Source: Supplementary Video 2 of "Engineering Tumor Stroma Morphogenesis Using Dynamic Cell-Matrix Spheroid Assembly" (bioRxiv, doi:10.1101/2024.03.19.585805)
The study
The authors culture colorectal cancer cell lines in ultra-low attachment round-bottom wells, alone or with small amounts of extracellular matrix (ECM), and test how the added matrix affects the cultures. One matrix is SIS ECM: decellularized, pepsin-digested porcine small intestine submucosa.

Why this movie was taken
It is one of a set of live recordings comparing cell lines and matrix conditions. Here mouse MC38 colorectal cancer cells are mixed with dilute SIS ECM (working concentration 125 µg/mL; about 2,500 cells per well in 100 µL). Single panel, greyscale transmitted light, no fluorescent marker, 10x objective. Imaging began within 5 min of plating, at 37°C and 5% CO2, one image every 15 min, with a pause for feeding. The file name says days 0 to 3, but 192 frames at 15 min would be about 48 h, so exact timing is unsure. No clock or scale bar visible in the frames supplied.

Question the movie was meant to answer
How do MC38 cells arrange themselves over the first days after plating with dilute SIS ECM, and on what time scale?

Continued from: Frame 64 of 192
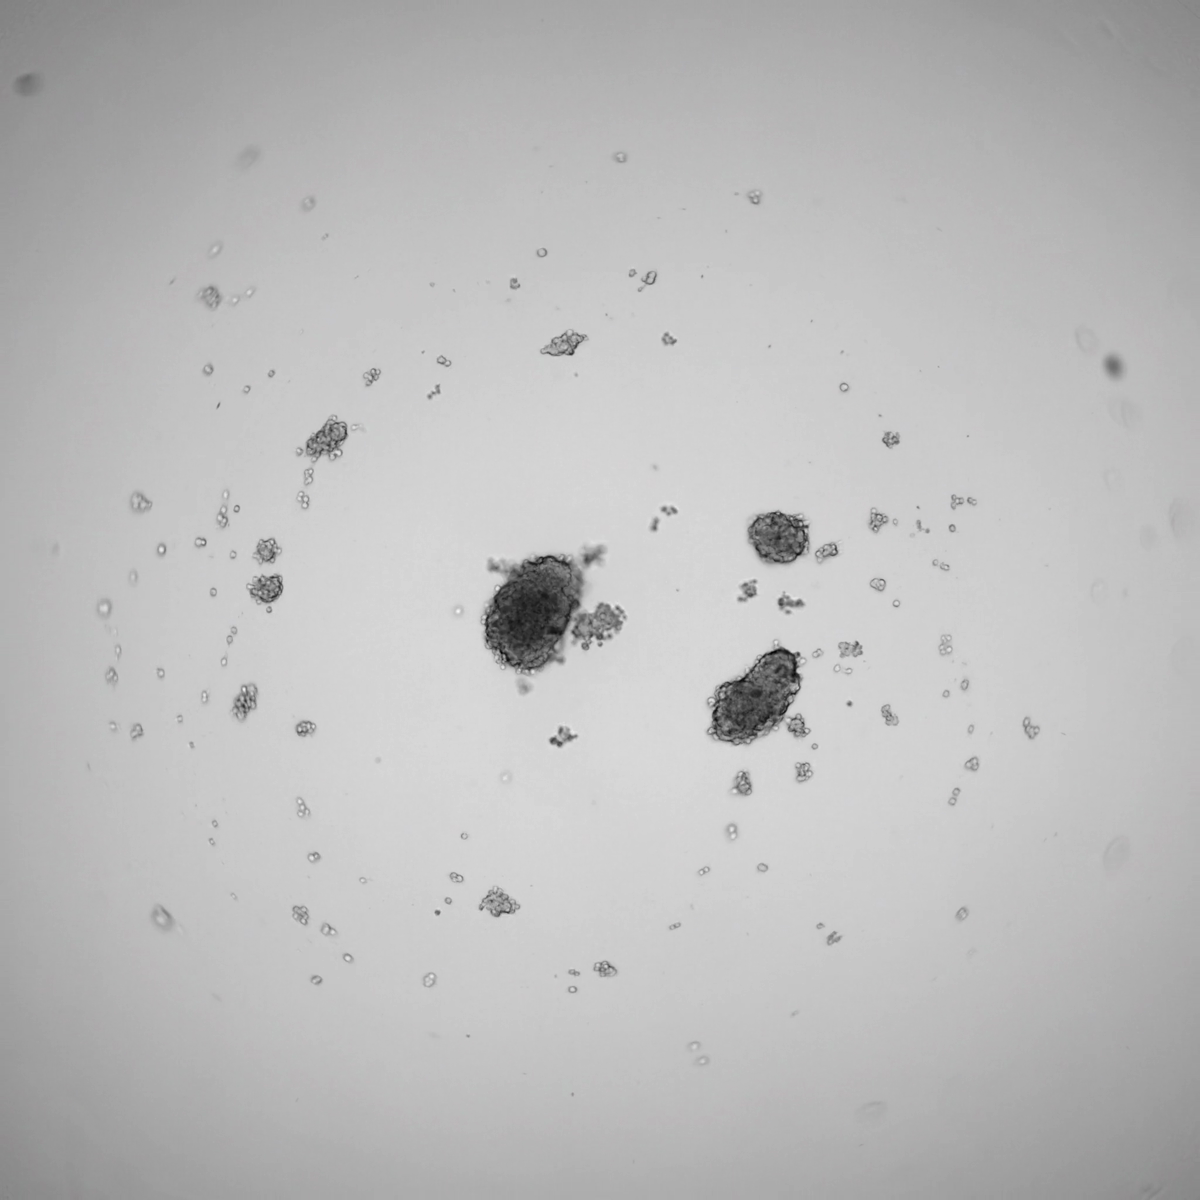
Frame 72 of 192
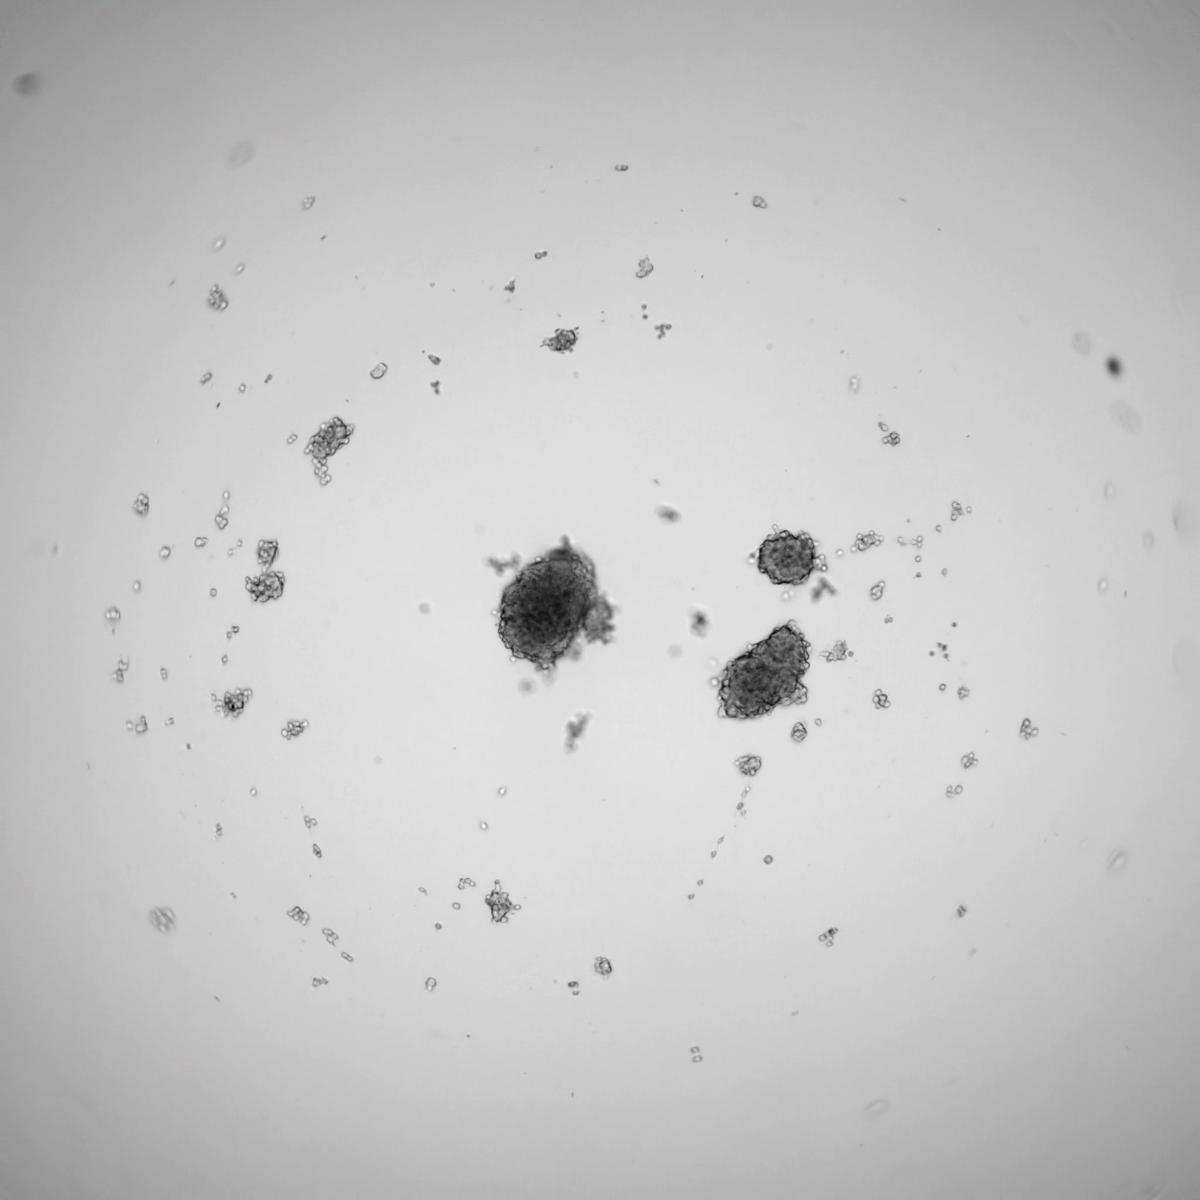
The two smaller MC38 aggregates are converging, and the fused one is still rounding. Over nominally two hours their gap shrank by about half, each moving toward the other. The fused body also shortened, broadened and took in its attached clump, while another small clump moved into the vacated place beside it. The debris-like cells flanking the ovoid were pressed more tightly against it, but remain a distinct grainy fringe, so they are captured rather than integrated.

Below the fused body, a few separated cells now trail in a nearly straight file from a small clump, and the file has shifted toward the aggregates. Aligned cells moving together suggest that they share an unseen strand, perhaps reassembled collagen, under pull from contractile cells. This strengthens the case for matrix traction, although drift or sliding down the curved floor could also move them inward. Clumps between the aggregates move in differing directions, so no single flow or pull explains all the motion. Three main bodies remain separate.

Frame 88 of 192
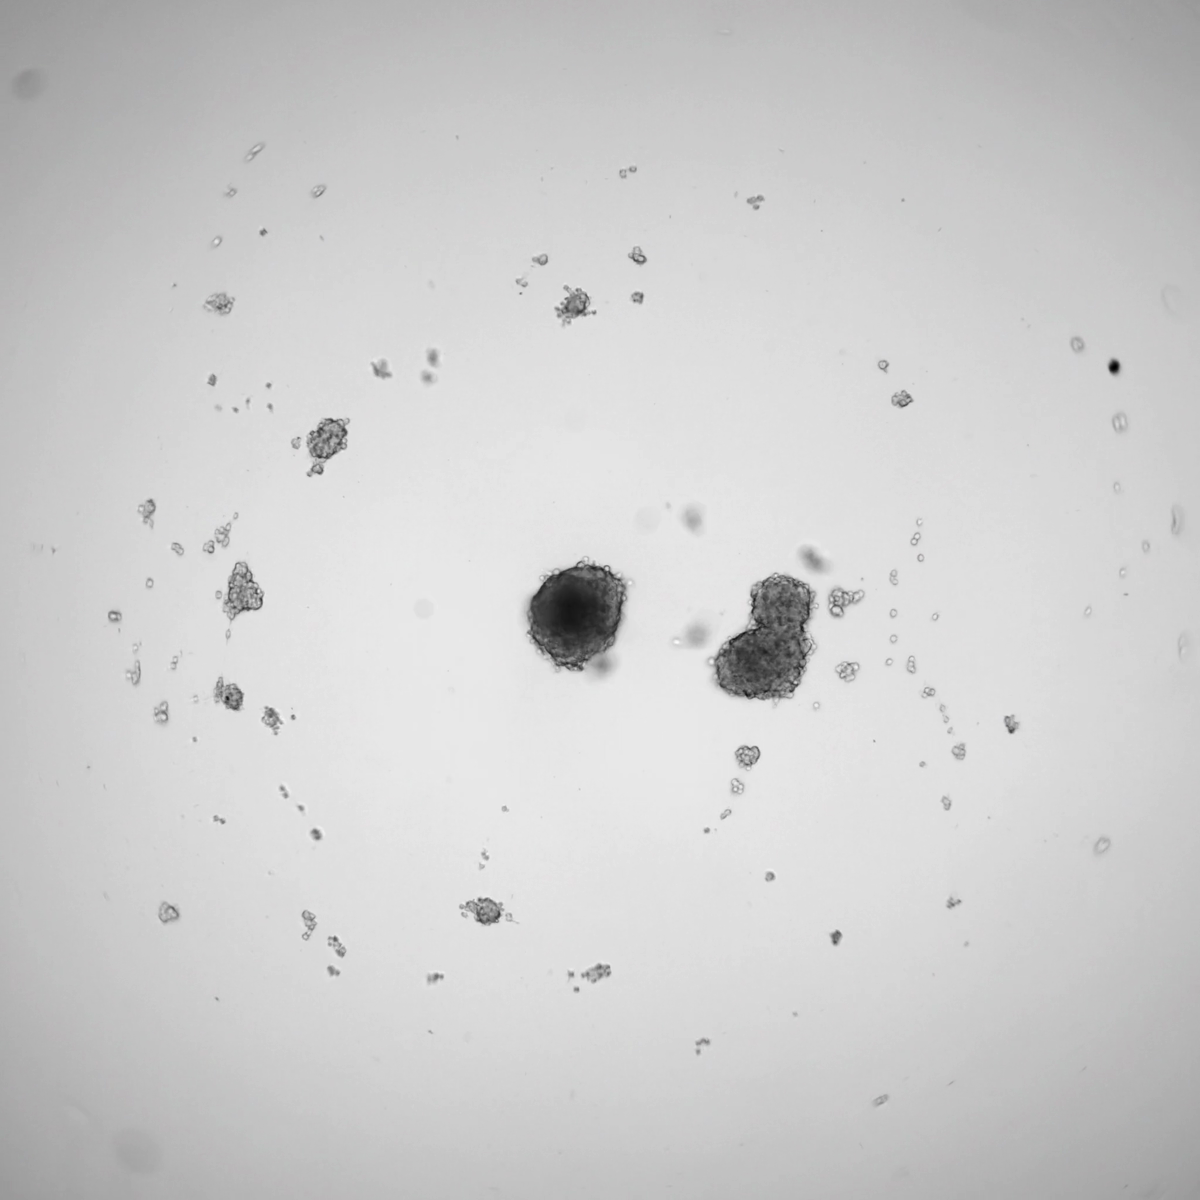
Two of the three main MC38 bodies have fused. The smaller aggregates closed their gap and touched within about two nominal hours. Over the next two, their narrow neck widened to nearly the smaller lobe's diameter, as cadherin adhesion spreading along the contact and cortical tension would produce. Notches still mark the join, so rounding is incomplete. Two small clumps beside the larger partner were absorbed before the neck formed.

The ovoid has become nearly spherical and darker-cored. Its grainy fringe was drawn against its flank and has largely vanished within about two hours, so my "captured rather than integrated" now looks too static, although some of it may lie above or below the body.

The straight file has roughly halved in length as its cells gathered into small clumps, supporting contraction along a shared strand. Some peripheral clumps moved outward or toward neighbours, and two merged, so inward sliding cannot explain all the motion; local traction through unseen matrix is plausible, but drift remains possible. The sphere has edged toward the fused pair, but they remain separate.

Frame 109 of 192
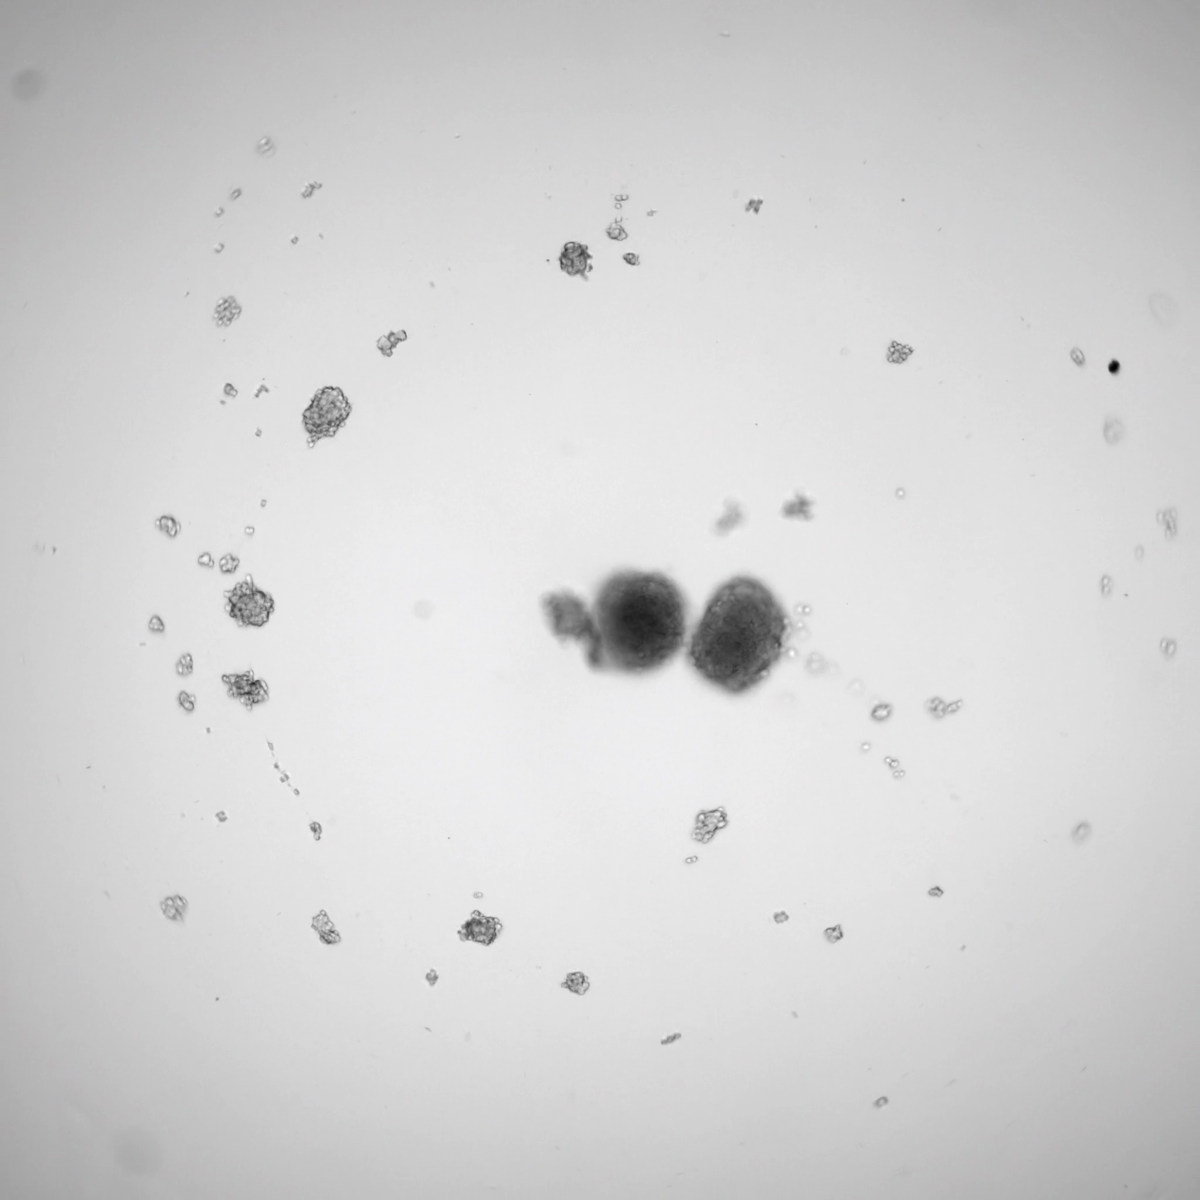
The last two large MC38 bodies are being drawn together while the fused pair finishes rounding. Over nominally five hours their gap closed to a sliver, slightly faster toward the end, the sphere travelling about one and a half times as far as its partner. The partner's notches smoothed away, leaving an ovoid, as expected if its cells exchange neighbours under cortical tension. No joining neck is visible yet.

On its outer flank the partner drew in two small clumps. A nearly straight chain of separate cells between this flank and a small clump farther out also shortened, its cells gathering as the clump came closer. The chain suggests a shared strand, collagen or thin cell processes, under pull.

The sphere's grainy fringe has re-emerged as a distinct clump on its trailing flank, still joined to it by a short stalk of cells. Captured therefore fits better than integrated. A focus shift makes the clump clearer, suggesting that it sits at a different height.

The small clump heading the straight file moved outward, away from the large bodies, gathering file cells into itself. Inward sliding cannot explain this; contraction along an unseen strand fits better. Other peripheral clumps also converged locally and rounded, forming small satellite aggregates.

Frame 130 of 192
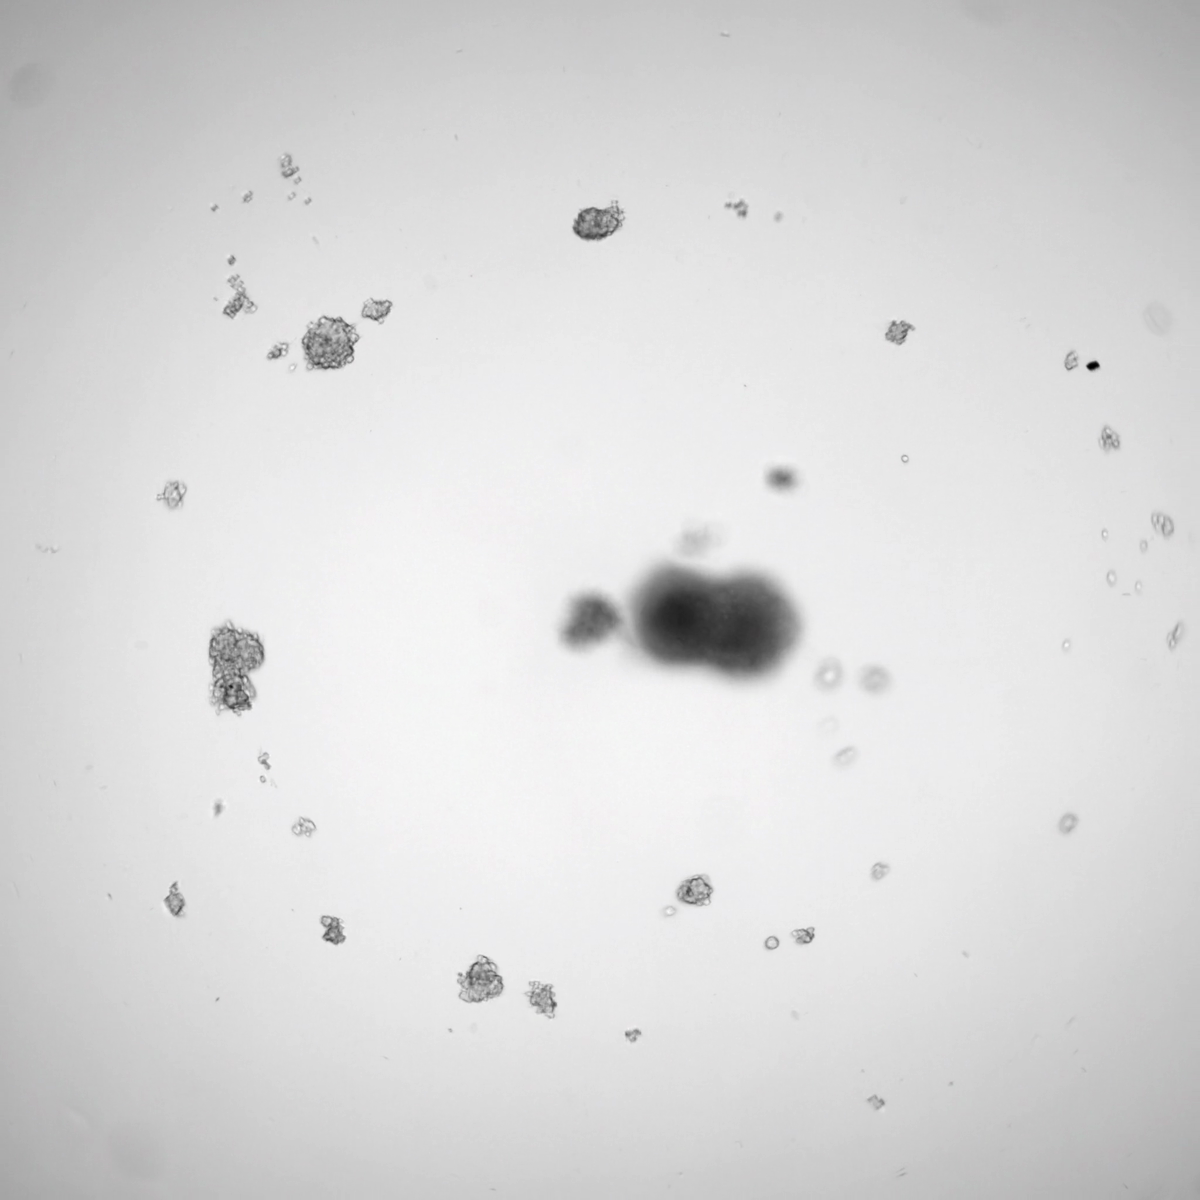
The last two large MC38 bodies have fused, so most of the cell mass is now one body. They touched within about half an hour, the sphere covering most of the remaining sliver. Their neck then broadened quickly over the next two hours and more slowly afterwards, as expected when adhesion zips up the contact first and surface tension must then move deeper tissue. The bilobed outline shows rounding is unfinished.

The stalk joining the grainy clump to the sphere let go within about 45 minutes. The clump then folded in, rounded up and followed close behind the sphere without rejoining it. Its hold was weak, yet its rounding implies cohesive, probably living, contractile cells.

On the opposite flank, a faint straight line briefly ran from the main body toward the clump at the end of the cell chain. That clump and a neighbour then moved several cell diameters inward, as if reeled in.

Satellite aggregates are repeating the sequence: one absorbed two neighbouring clumps, and two others joined through a broad neck. Several moved outward, some toward nearby clumps, which sliding down the curved floor cannot explain. Local pulling through collagen or cell processes remains plausible, but fluid flow could contribute.

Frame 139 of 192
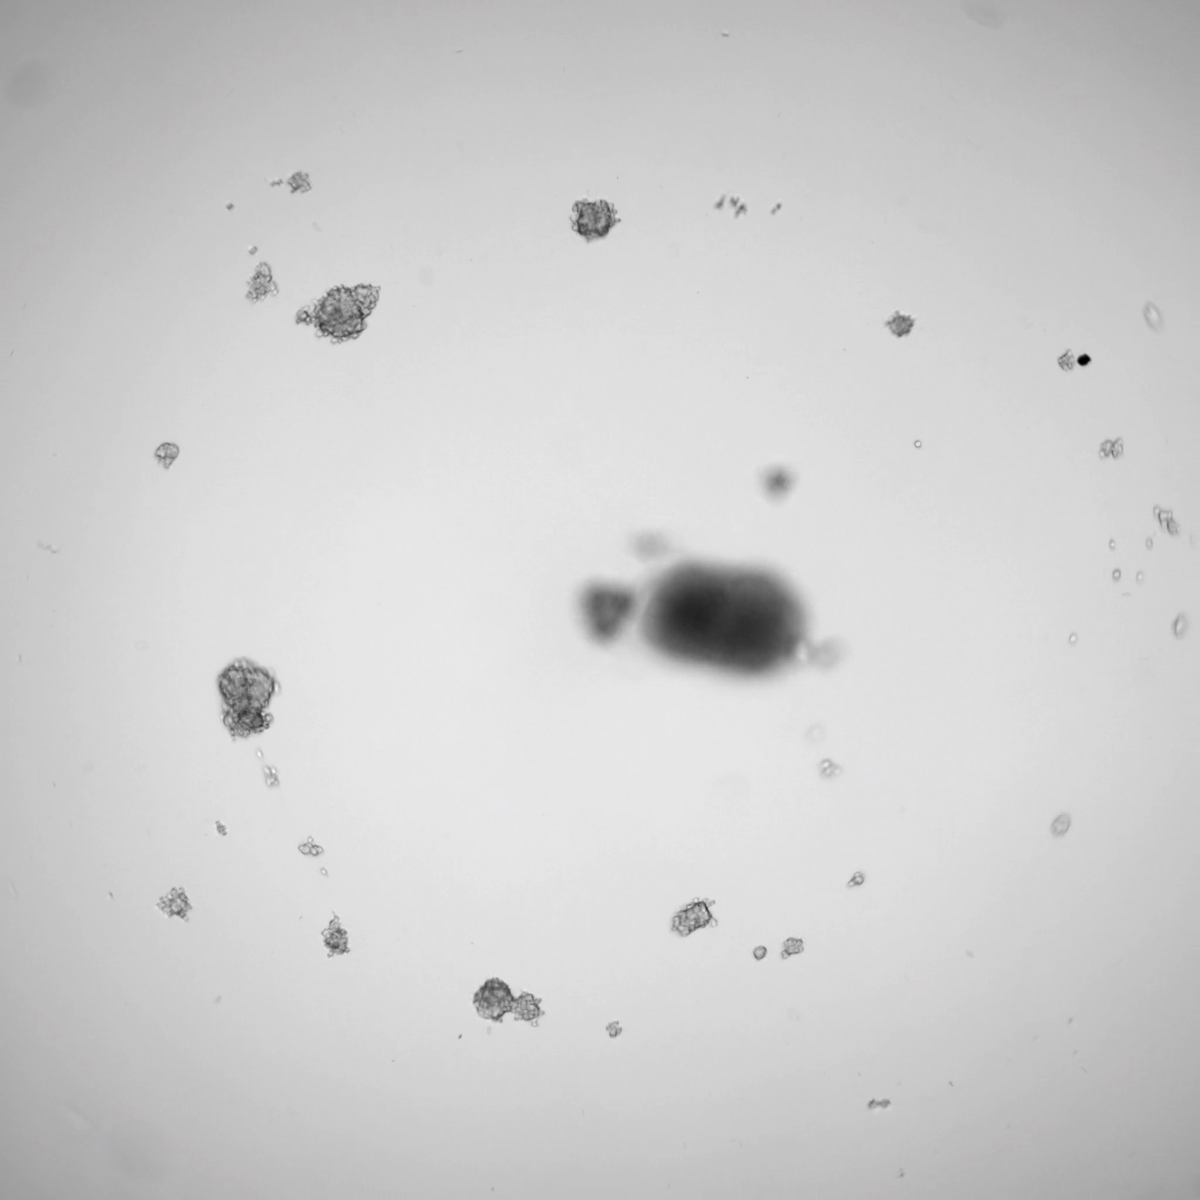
The fused MC38 body is still rounding, now slowly. Over nominally two hours its side notches became much shallower, turning the bilobed mass into a short capsule, while its length fell only slightly. Cells probably keep exchanging neighbours under cortical tension, and that rearrangement of deep tissue limits the pace. Defocus may soften the outline.

The grainy clump beside it first lost ground, its gap at least doubling, then closed back to a sliver within about half an hour. Such a late, quick approach suggests a pull through a slack or unseen tether, though drift could also do it. On the opposite flank, the two small clumps at the end of the former cell chain drew together and now appear to touch the body.

The satellites continue to fuse locally. One took in a small clump on one side within about an hour and later gained another on the other side; two more have just touched; and a two-lobed one shortened. Even small groups thus retain cohesion and contractility, yet the satellites remain separate from the main body.

